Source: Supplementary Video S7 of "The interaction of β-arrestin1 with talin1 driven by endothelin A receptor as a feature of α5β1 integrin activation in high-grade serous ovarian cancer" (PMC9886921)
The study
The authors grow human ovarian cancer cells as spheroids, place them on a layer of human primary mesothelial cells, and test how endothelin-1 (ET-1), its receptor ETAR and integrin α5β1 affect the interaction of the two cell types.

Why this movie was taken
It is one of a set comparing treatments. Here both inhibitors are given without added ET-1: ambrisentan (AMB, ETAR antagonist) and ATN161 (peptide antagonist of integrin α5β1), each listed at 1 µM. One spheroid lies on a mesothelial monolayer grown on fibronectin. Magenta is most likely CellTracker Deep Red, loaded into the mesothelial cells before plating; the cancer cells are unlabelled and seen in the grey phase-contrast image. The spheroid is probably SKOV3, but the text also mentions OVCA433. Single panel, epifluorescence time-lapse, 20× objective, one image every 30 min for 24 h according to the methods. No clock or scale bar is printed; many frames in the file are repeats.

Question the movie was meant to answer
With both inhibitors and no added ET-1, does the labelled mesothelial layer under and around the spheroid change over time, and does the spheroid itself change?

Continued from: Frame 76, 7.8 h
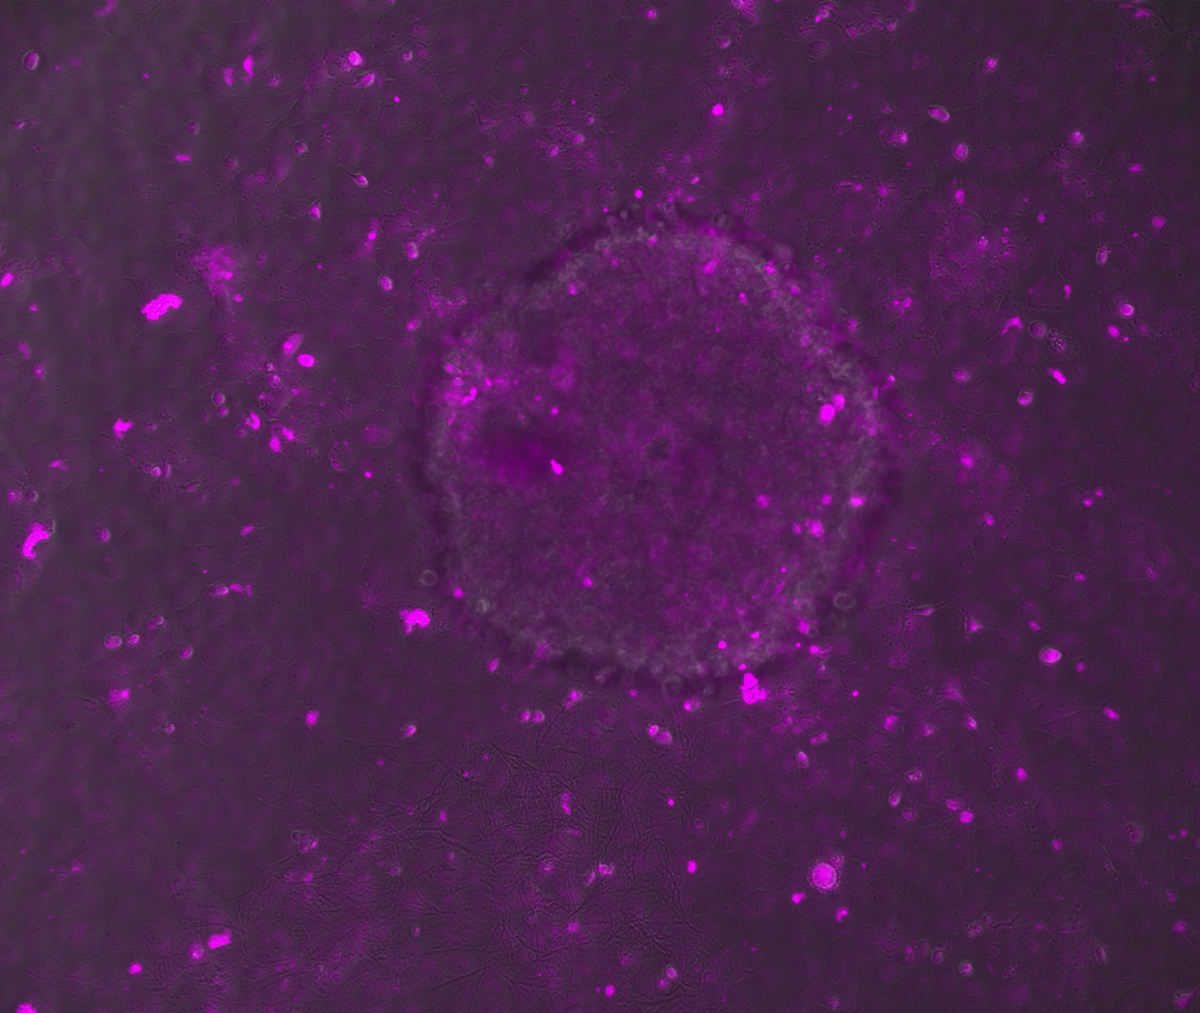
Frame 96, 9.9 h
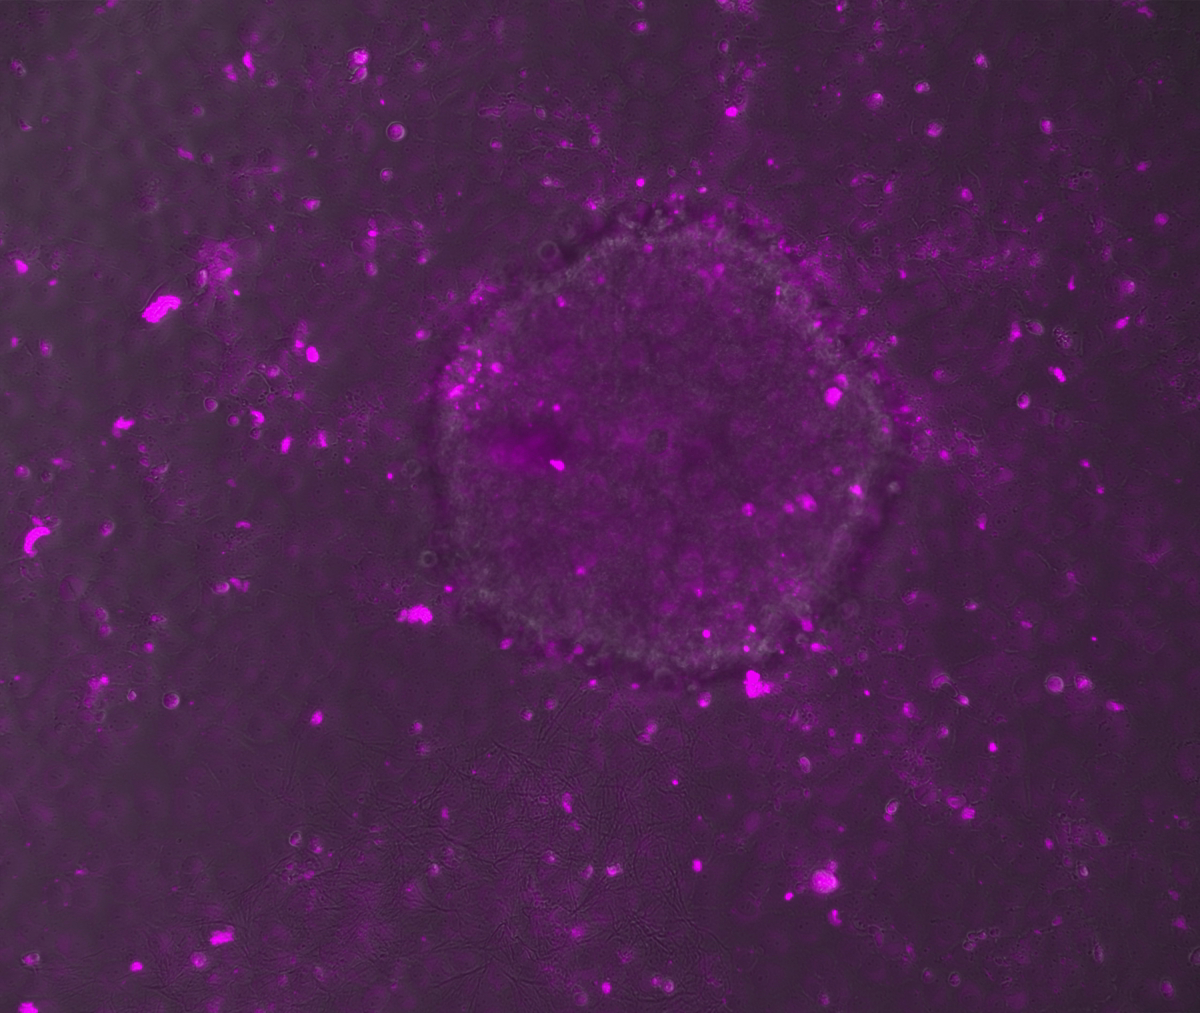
The spheroid remains cohesive and non-invasive at nearly ten hours and keeps compacting slowly, its outlined area now about 5% below that at 1 h, but not evenly. From 8.6 h its outline becomes more angular, with a blunt corner on one flank, suggesting uneven tension or local adhesion rather than relaxation toward a sphere. Rounded, ring-like tumour cells now stand proud of the upper rim, so surface cells loosen while the aggregate tightens. No tumour cells fan out.

Just beyond the blunt corner, a compact labelled body becomes a granular patch by 8.6 h, and by 9.9 h small labelled bodies lie between it and the rim. Mesothelial cells there are probably blebbing, fragmenting or losing adhesion; being so close, tumour contact could contribute, but debris drifting in or coming into focus is also possible. No dark gap has opened in the dyed layer, so this is not clearance.

Farther away, a rounded labelled cell becomes irregular by 8.9 h, and two rounded bodies lie near its site by 9.6 h. Division, breakup or separation of two touching cells could explain this. The cell that rounded up with blebs at 7.8 h loses its ring of blebs, shrinks and becomes irregular instead of dividing or flattening again, which strengthens the reading that it is dying.

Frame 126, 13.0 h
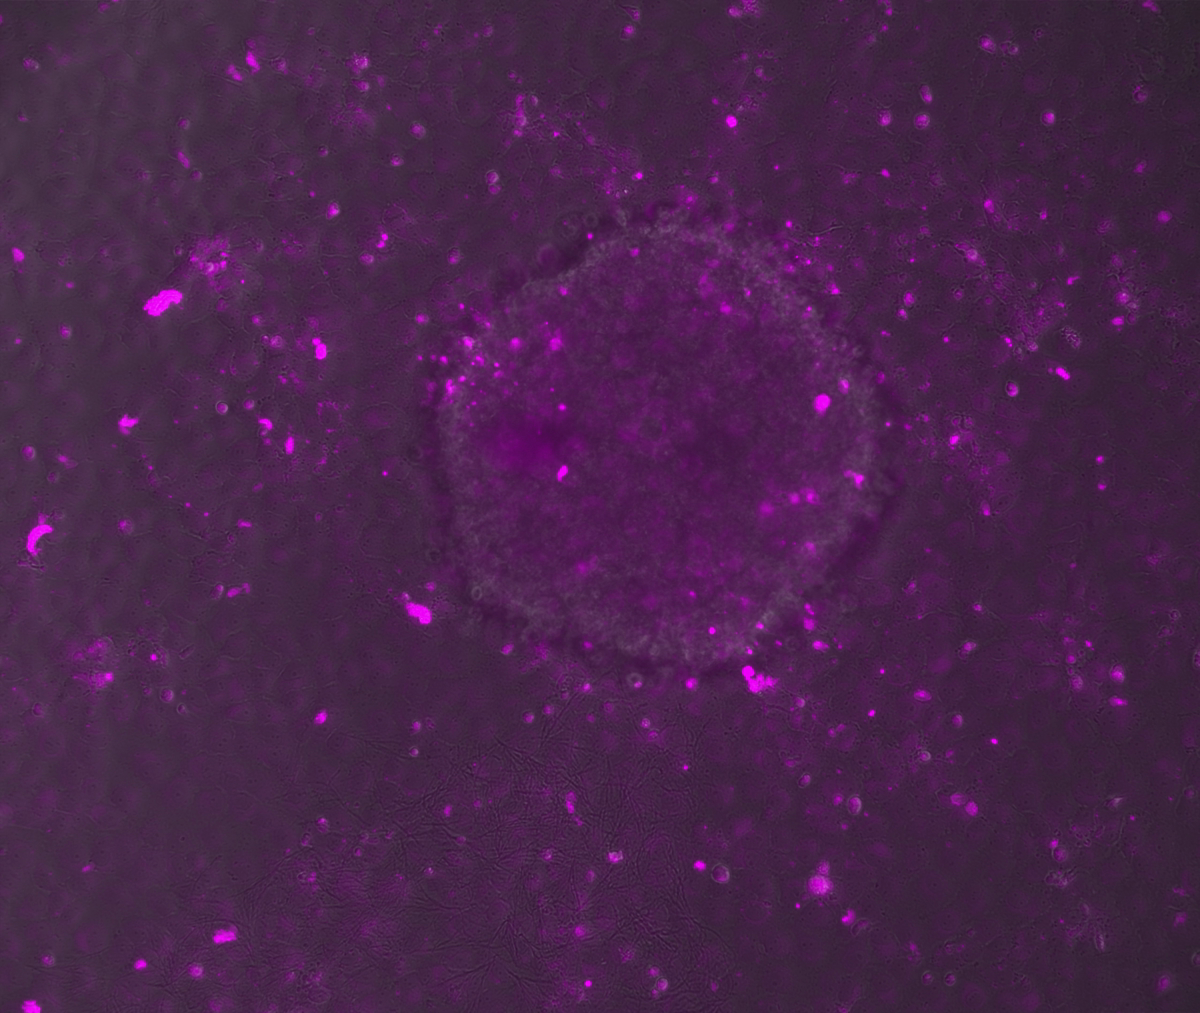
The spheroid stays closed and non-invasive through 13 h, and compaction is its main change: its outlined area is roughly a tenth below that at 1 h, and the lower margin has drawn in by about 4% of the spheroid's diameter since 9.9 h. A dark mass deep in the spheroid stays in place meanwhile, so the tumour cells are pulling together rather than the whole ball sliding. The blunt corner noted earlier also softens and retreats a little by 13.0 h, and a labelled body just inside it shifts inward. Single rounded cells show along this edge, but none spreads onto the mesothelium.

The small labelled bodies that lay against that corner thin out, leaving a granular patch farther from the rim. More granular labelled material appears beyond the upper flank from about 11.5 h, probably mesothelial cells blebbing or fragmenting, or debris collecting. This is patchy loss of condition rather than an advancing clearance front: flat cells with clear outlines still fill the sheet up to the border.

The attached clump at the lower margin opens into two or more bodies by 12.0 h, so its cells or fragments are loosely joined. Non-invasion now outlasts a short attachment lag, but the untreated spheroid of this set does not invade by this time either, so it cannot be credited to blockade.

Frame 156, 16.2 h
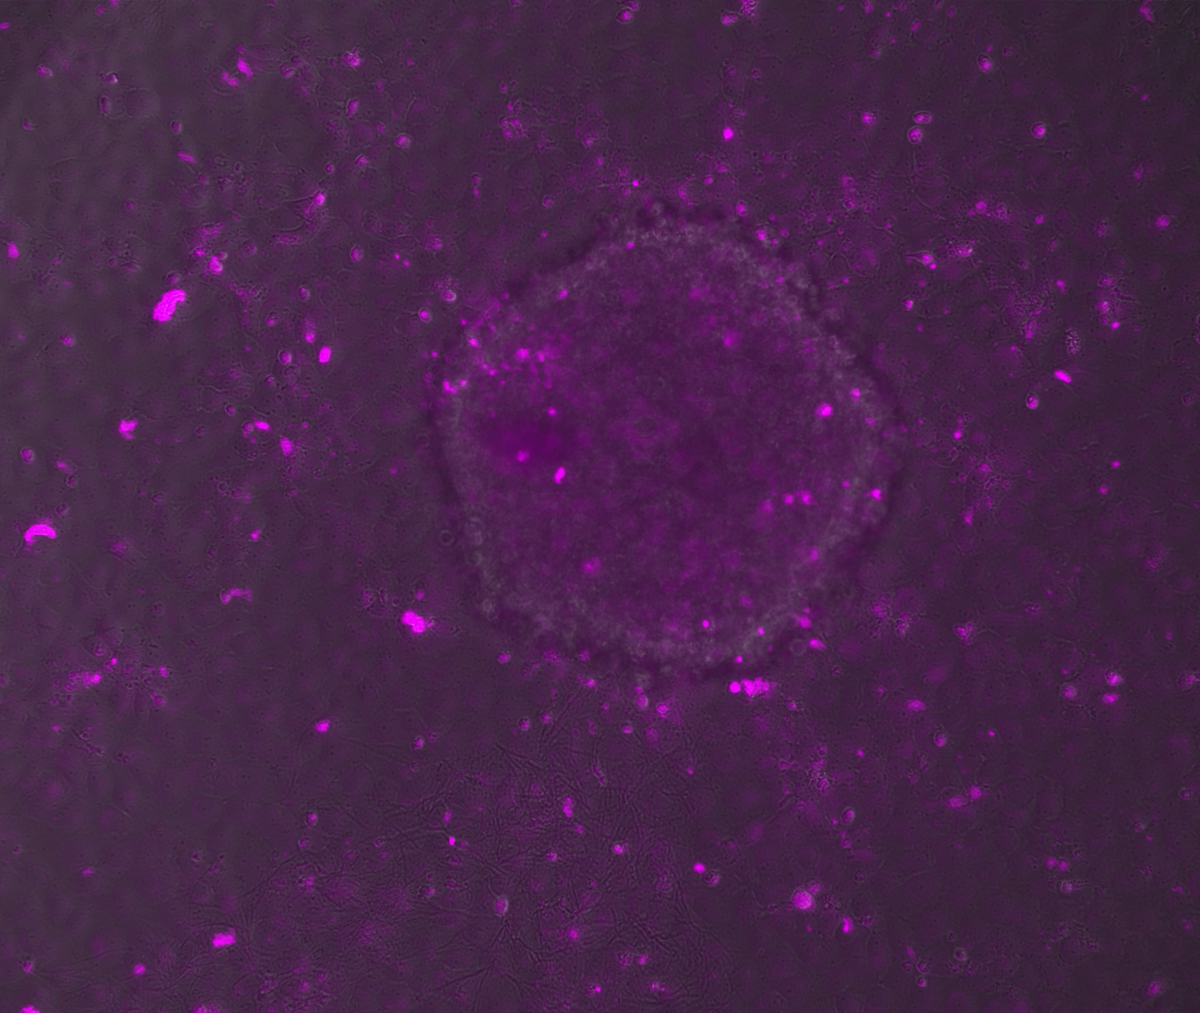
The spheroid remains cohesive and does not invade by 16 h, but it does not contract further: the flank facing the granular patches bulges outward slightly, mostly by 14.6 h, and stays bluntly pointed. Rounded tumour cells stand out along that rim without flattening onto the mesothelium, so uneven tension or local rearrangement is likelier than the start of a spread skirt. The attached clump at the lower margin opens into a row of bodies along the edge, consistent with loosely joined cells or debris being moved.

The labelled layer is changing more than the spheroid. Beyond the bulging flank, a faint granular patch emerges around 14.6 h and becomes more branched, and similar patches appear farther down by 15.7 to 16.2 h. I earlier favoured fragmentation for such patches, but their splayed shape fits thin, spreading mesothelial cells with dye in vesicles at least as well. The dim layer still shows no clear gap at the border, so these patches are not evidence of clearance.

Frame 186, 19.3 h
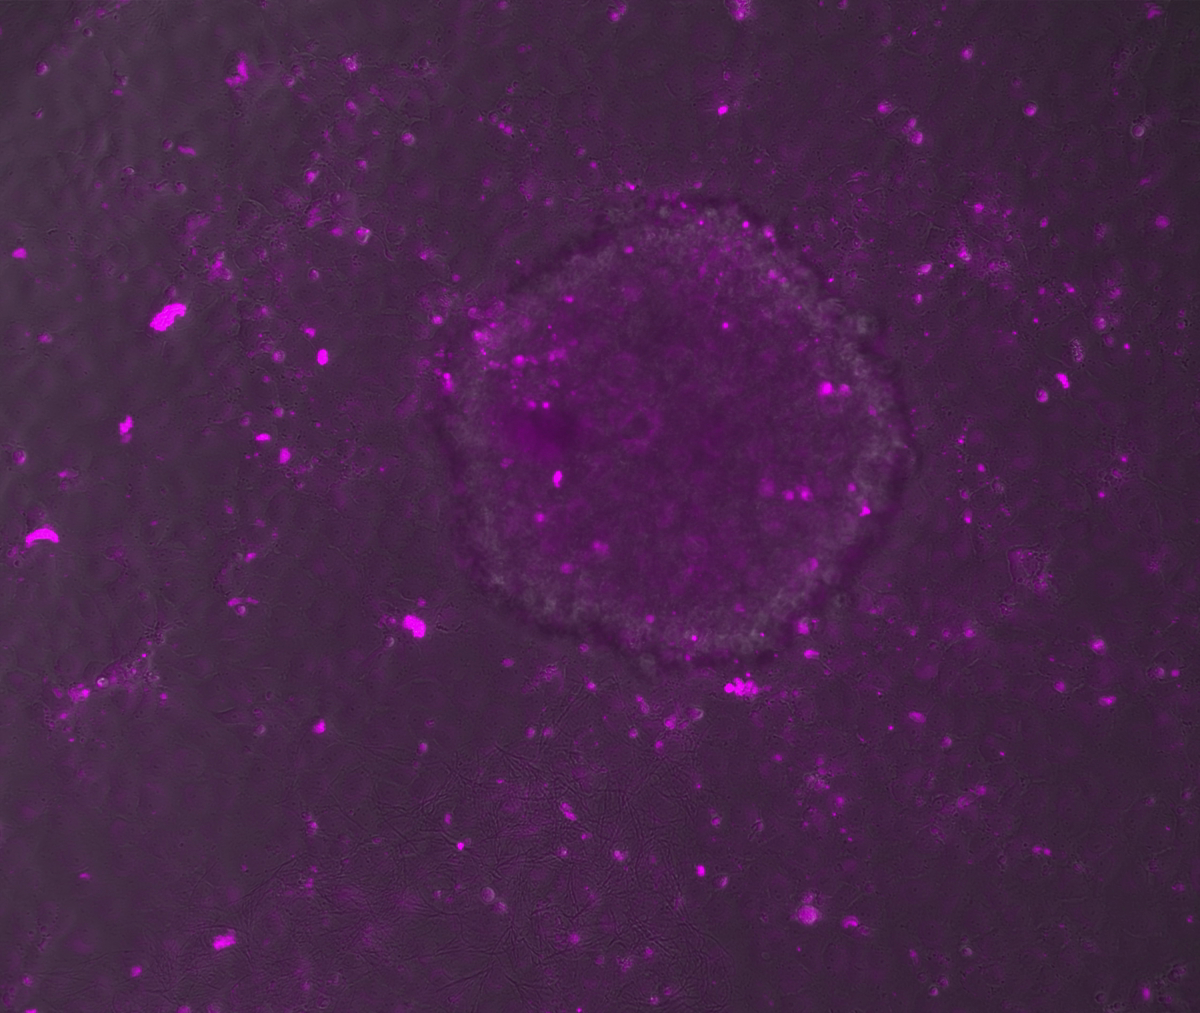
The spheroid remains a cohesive, non-invading aggregate at 19 h, but it has begun to shift as a whole. Its inner texture, a dark mass deep within it and the lower and upper margins all move the same way relative to the sheet, away from the attached clump at the lower margin, by about 3% of the spheroid's diameter. The ball is therefore probably sliding or rolling a little on top of the mesothelium, which suggests weak anchorage, rather than only contracting. The flank facing the granular patches pushes out a little further, and rounded unlabelled cells bulge there from about 18.3 h, but no cells flatten into a skirt.

On the opposite flank, labelled bodies spread along and just outside the rim from about 17.7 h. They are probably adherent mesothelial cells or debris being shifted by rim cells. Inside the outline, one labelled body gives way to a close pair, so clumped bodies may have separated.

Some mesothelial cells still look attached and active: far from the spheroid, a granular patch lengthens into a branched streak by 18.8 h, and by 19.3 h a broad granular cell appears beyond the bulging flank as other patches fade. This strengthens the spreading-cell reading over simple fragmentation. The layer shows no clear gap at the border, and flat cells cover the ground from which the lower margin has withdrawn.

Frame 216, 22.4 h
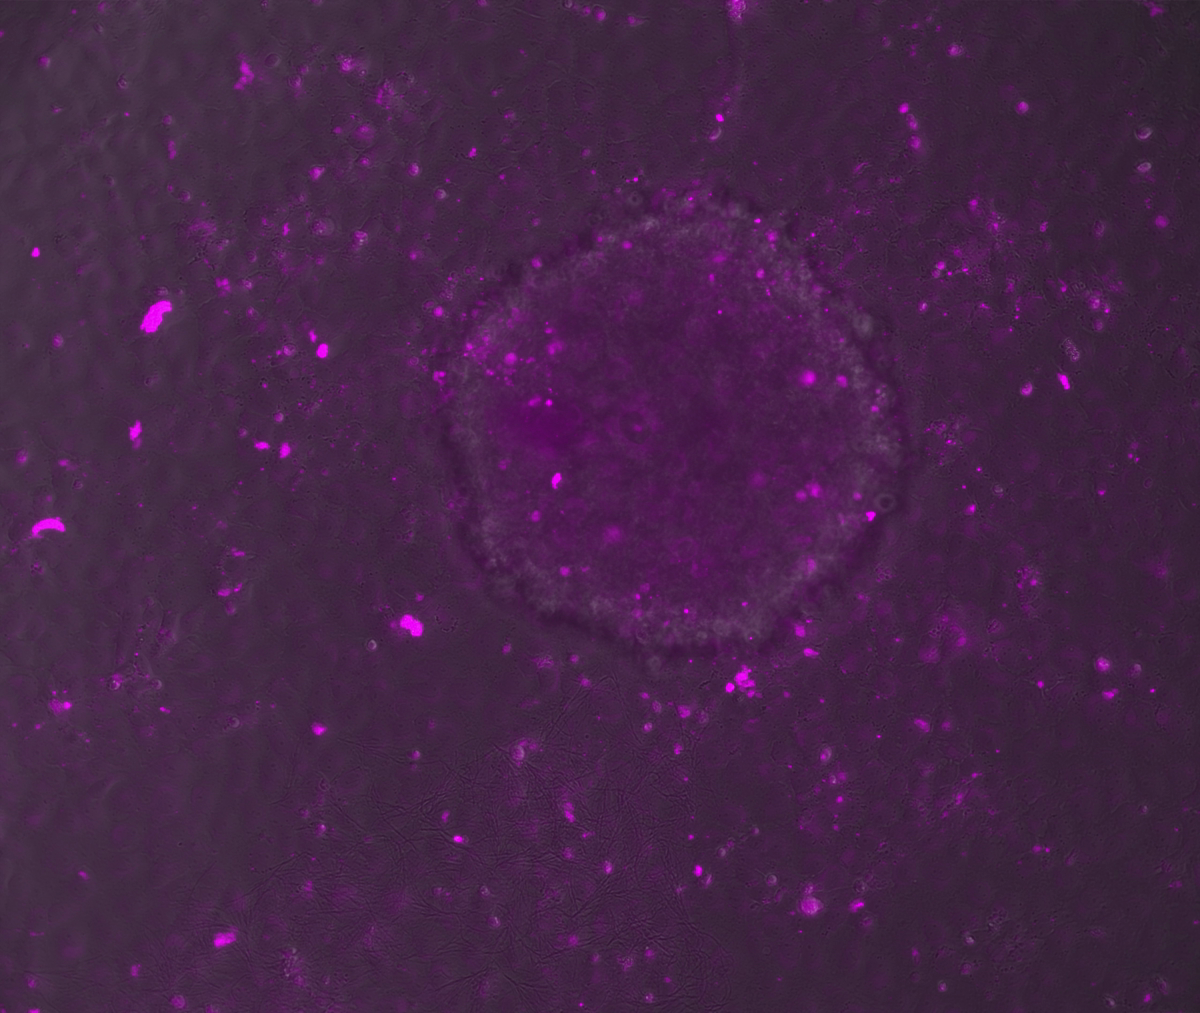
The spheroid remains a cohesive, non-invading aggregate at 22.4 h, and the bluntly pointed flank pulls back slightly instead of extending. A labelled body near that flank shifts inward and its close partner dims, so rim tumour cells are probably contracting or rearranging, though tilting could contribute. A rounded, unlabelled cell shows there from about 21.4 h, but it does not flatten onto the mesothelium. The clump at the lower margin regroups, consistent with loosely joined cells or debris.

Some mesothelial cells remain changeable. Far from the spheroid, the branched streak shortens from about 20.3 h and fades to a small patch, while the broad granular cell beyond the flank becomes compact and another granular patch appears nearer the rim. Extension followed by retraction suits live, weakly spread cells, although late deterioration or focus change is possible.

The dyed layer still shows no clear gap at the border. Almost a day without visible clearance fits ETAR and α5β1 blockade, but low baseline invasion without added ET-1 would look the same; the layer underneath stays unresolved.

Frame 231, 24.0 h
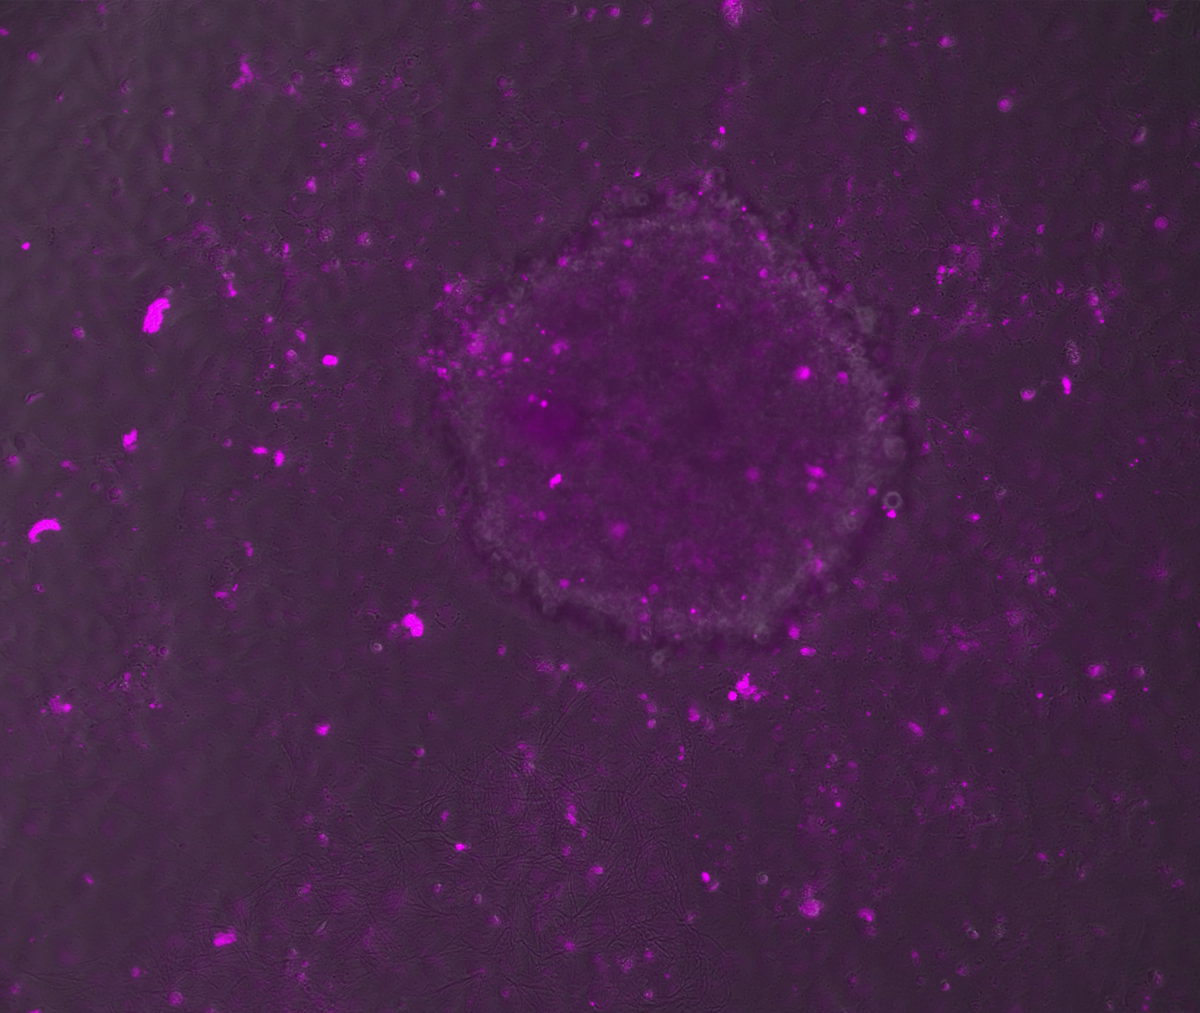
The spheroid ends the day as a closed aggregate that has not invaded, although its surface cells keep loosening and rearranging. Rounded, unlabelled cells, probably tumour cells, stand out further at the upper rim from about 23.5 h, adding to those already loose there, and another is distinct on the flank facing the granular patches. None flattens onto the mesothelium. A small labelled body on that flank moves from the inner side of a round rim cell, across it by 23.5 h, to its outer edge by 24.0 h. Rim cells probably carry it, though the round cell could be shifting or rolling.

The granular patch nearest this flank thins to scattered dots, while one farther down loosens and changes shape. Retraction of weakly spread mesothelial cells or fragmentation would explain this, and neither forms an advancing front.

The mesothelium has opened no visible gap around the spheroid in 24 h. The lower margin has withdrawn by more than a tenth of the spheroid's diameter since the start, and flat cells with normal dye level cover the ground it left, so the sheet there stayed in place. This is what blockade should look like, but the untreated spheroid of this set does not invade either, so low baseline clearance without added ET-1 explains it as well. The layer still covered remains unresolved.

